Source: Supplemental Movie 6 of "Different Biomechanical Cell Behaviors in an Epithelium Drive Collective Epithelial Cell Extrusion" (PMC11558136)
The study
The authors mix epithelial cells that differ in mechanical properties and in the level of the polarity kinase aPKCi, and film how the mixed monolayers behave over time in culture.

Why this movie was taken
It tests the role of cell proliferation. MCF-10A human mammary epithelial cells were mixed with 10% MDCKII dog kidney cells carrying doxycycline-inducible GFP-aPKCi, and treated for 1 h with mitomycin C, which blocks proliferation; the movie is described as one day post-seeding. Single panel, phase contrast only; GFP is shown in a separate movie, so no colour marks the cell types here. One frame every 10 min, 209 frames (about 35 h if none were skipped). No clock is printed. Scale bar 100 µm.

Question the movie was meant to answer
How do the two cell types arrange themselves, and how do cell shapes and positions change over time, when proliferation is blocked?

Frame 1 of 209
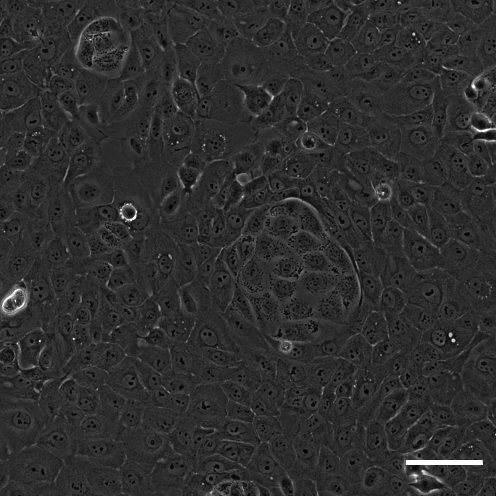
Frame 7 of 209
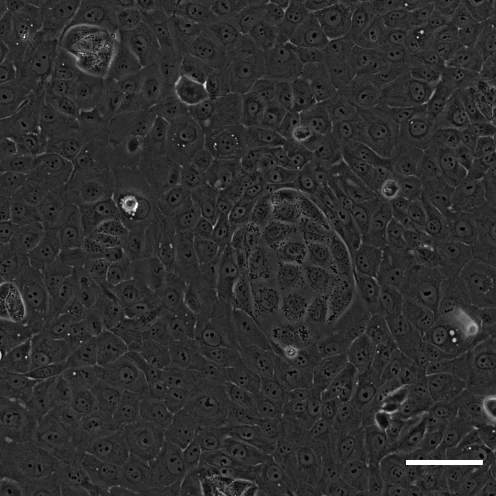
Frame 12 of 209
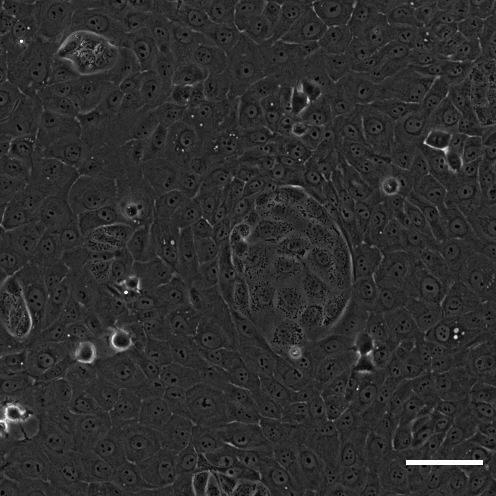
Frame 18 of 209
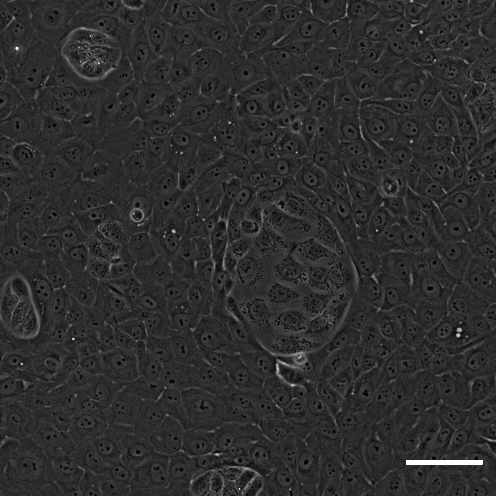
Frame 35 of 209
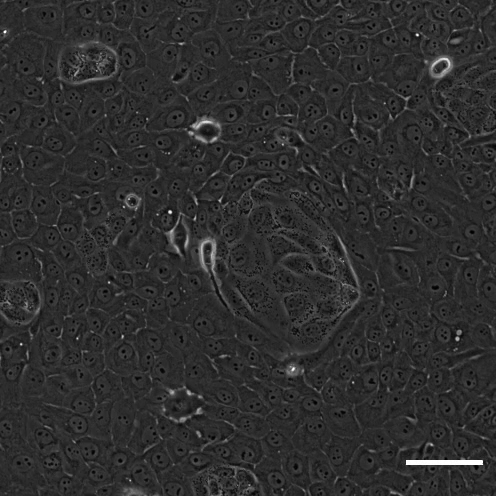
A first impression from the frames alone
The island expands in one direction only, toward the upper left, while its right and lower edges hardly move. Comparing first and last frames, the left and top borders each move outward by well over 100 µm, while the right and lower limits end close to where they began despite excursions between. The debris pair at the far right stays in place, so this is not stage drift. Over the same time the small granular group to the left and the upper island are displaced away from the advancing side. Purely passive spreading of each cell would be expected to be more symmetrical. Unequal resistance from neighbours, a sheet-scale flow or a shared crawling polarity could bias it. The late nested lamellae on the left face the same way as the net advance, which suggests collective polarity, but that is inference.

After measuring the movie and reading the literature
Cell island spreads off-centre in a moving sheet
One island of kidney cells, treated to stop division, more than tripled its area almost entirely toward the upper left while much of the surrounding sheet also moved left; two islands in an untreated movie also grew one-sidedly, in other directions, and the cause is untested.

The observation holds for the one island filmed; its cause is untested. Outlines show left and top limits moving outward by 171 and 159 µm while right and lower limits end within about 5 µm of their start. Three of eight sectors (west to north) gain 133-155 µm; three (east to south) lose 35-50 µm. Area rises 3.35-fold and the centroid moves 78 µm left and 84 µm up. The companion GFP movie shows the same left rim advancing.

The first reader's drift control fails: the 'debris pair' is droplets beside a nucleus in a living cell, and no substrate mark was found. Linked nuclei are a better test. MCF-10A cells moved left by 33-96 µm in five of eight regions and hardly sideways in three. A rigid stage shift cannot do that, though a uniform part cannot be excluded.

The surrounding sheet was therefore moving too, on average 41 µm left and 16 µm up. This could account for half of the island's leftward shift but only a fifth of its upward shift. The upper-left neighbour shifted by about frame 60 with the main border still far away, so it was not pushed by contact; the left group may have been.

Easy local resistance is not well supported. A flat patch at upper left closed by frame 30, before most of the north-west advance. Starting density fails too: north and north-west were sparse and advanced, but east was sparse and retracted, and west was dense and advanced (crude counts).

The late nested lamellae are weak evidence for a shared crawling direction: by frame 150 the north-west front had made 153 of its 155 µm and the west 107 of 133 µm. Polarity remains possible for the unexplained upward part.

One-sided growth also occurs without mitomycin: in Movie 4 both measured islands show it, one rightward and one upward. Movie 3's single island is inconclusive. The one other mitomycin cluster, in Fig S2A, extends up and left from 18 to 35 h, which hints at a culture-wide flow or drift, from one low-resolution figure.

The paper plots area, speed and aspect ratio for that cluster but not direction, and describes early anisotropic expansion and pushing on MCF-10A elsewhere. Directed boundary motion between epithelial sheets is known (PMC9276766). I read this as a real but ordinary case: off-centre growth of one island inside a moving sheet. Flow, wandering, polarity and a culture-wide bias cannot be separated with one island.

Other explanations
1. Off-centre wandering plus growth, with no special cause (about 25%). For: 1 mitomycin island; in Movie 4, island A grows right (about 108 µm against 9 µm left, frames 70-280) and island B up, so direction varies. Against: the shift is large and persistent here. No null distribution could be built.
2. Self-generated collective polarity (about 20%). For: residual about -37,-68 µm after subtracting mean sheet flow; nested lamellae on the left at frames 195-209. Against: W and NW had already gained 107 of 133 and 153 of 155 µm by frame 150, so the late lamellae are not evidence for the earlier advance. Earlier polarity was not measured.
3. Stage drift or a culture-wide bias as the main cause (about 10%). For: no fixed mark; the 1 other mitomycin cluster, in Fig S2A, also extends up and left from 18 to 35 h with right and lower limits fixed (left about 79, top about 92 µm, read from a low-resolution figure). Against: regions differ by about 90 µm in x; from 0 to 18 h that cluster's right side moved out by about 28 µm.
4. Contact pushing of the neighbours: timing speaks against it for 1 of 2 neighbours (upper island); possible for the left group.

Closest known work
Nearest opened: PMC9276766 (passages). Colliding epithelial sheets: boundaries move down density gradients for 15-20 h, and MCF10A displaces other cell lines. Same: sustained, directed boundary motion between tissues. Differs: engineered rectangles and a pressure model; here an enclosed island whose advance did not follow starting density by sector. 
PMC11558136 (opened): same co-culture; cluster expansion, early anisotropy and pushing on MCF-10A; no net direction.
PMC6131553 (abstract only): coordinated sheet flow in confluent keratinocytes without a wound edge.
PMC4848481 (abstract only): compaction of one MDCK population by another.
Left as new: only the measured off-centre growth of 1 mitomycin-treated island and the flow around it.

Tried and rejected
Integrated optical flow: correct on a synthetic shift, but tracers slipped off visible cells over 208 frames (droplet pair about 25 px, right round cell about 60 px), so its totals, including apparent leftward motion at the right, were discarded for nuclear links. Those are short tracks (86 of 1,537 last 60 frames or more, none 190) summed by region, not whole-movie trajectories.
Droplet pair as drift marker: rejected. Search for static marks: no usable one.
Density as cause: fails in 2 of the 4 sectors that discriminate (E, W). Counts at frame 209 are unreliable where halos are strong.
Movie 3: centre moves only -5,-17 µm from frame 1 to the end, about -26,-26 µm from frame 60; inconclusive.
Movie 4 limits were box-checked by overlay, but its upper island leaves the frame, so its full extent upward is unknown; starting at frame 70 was my choice.

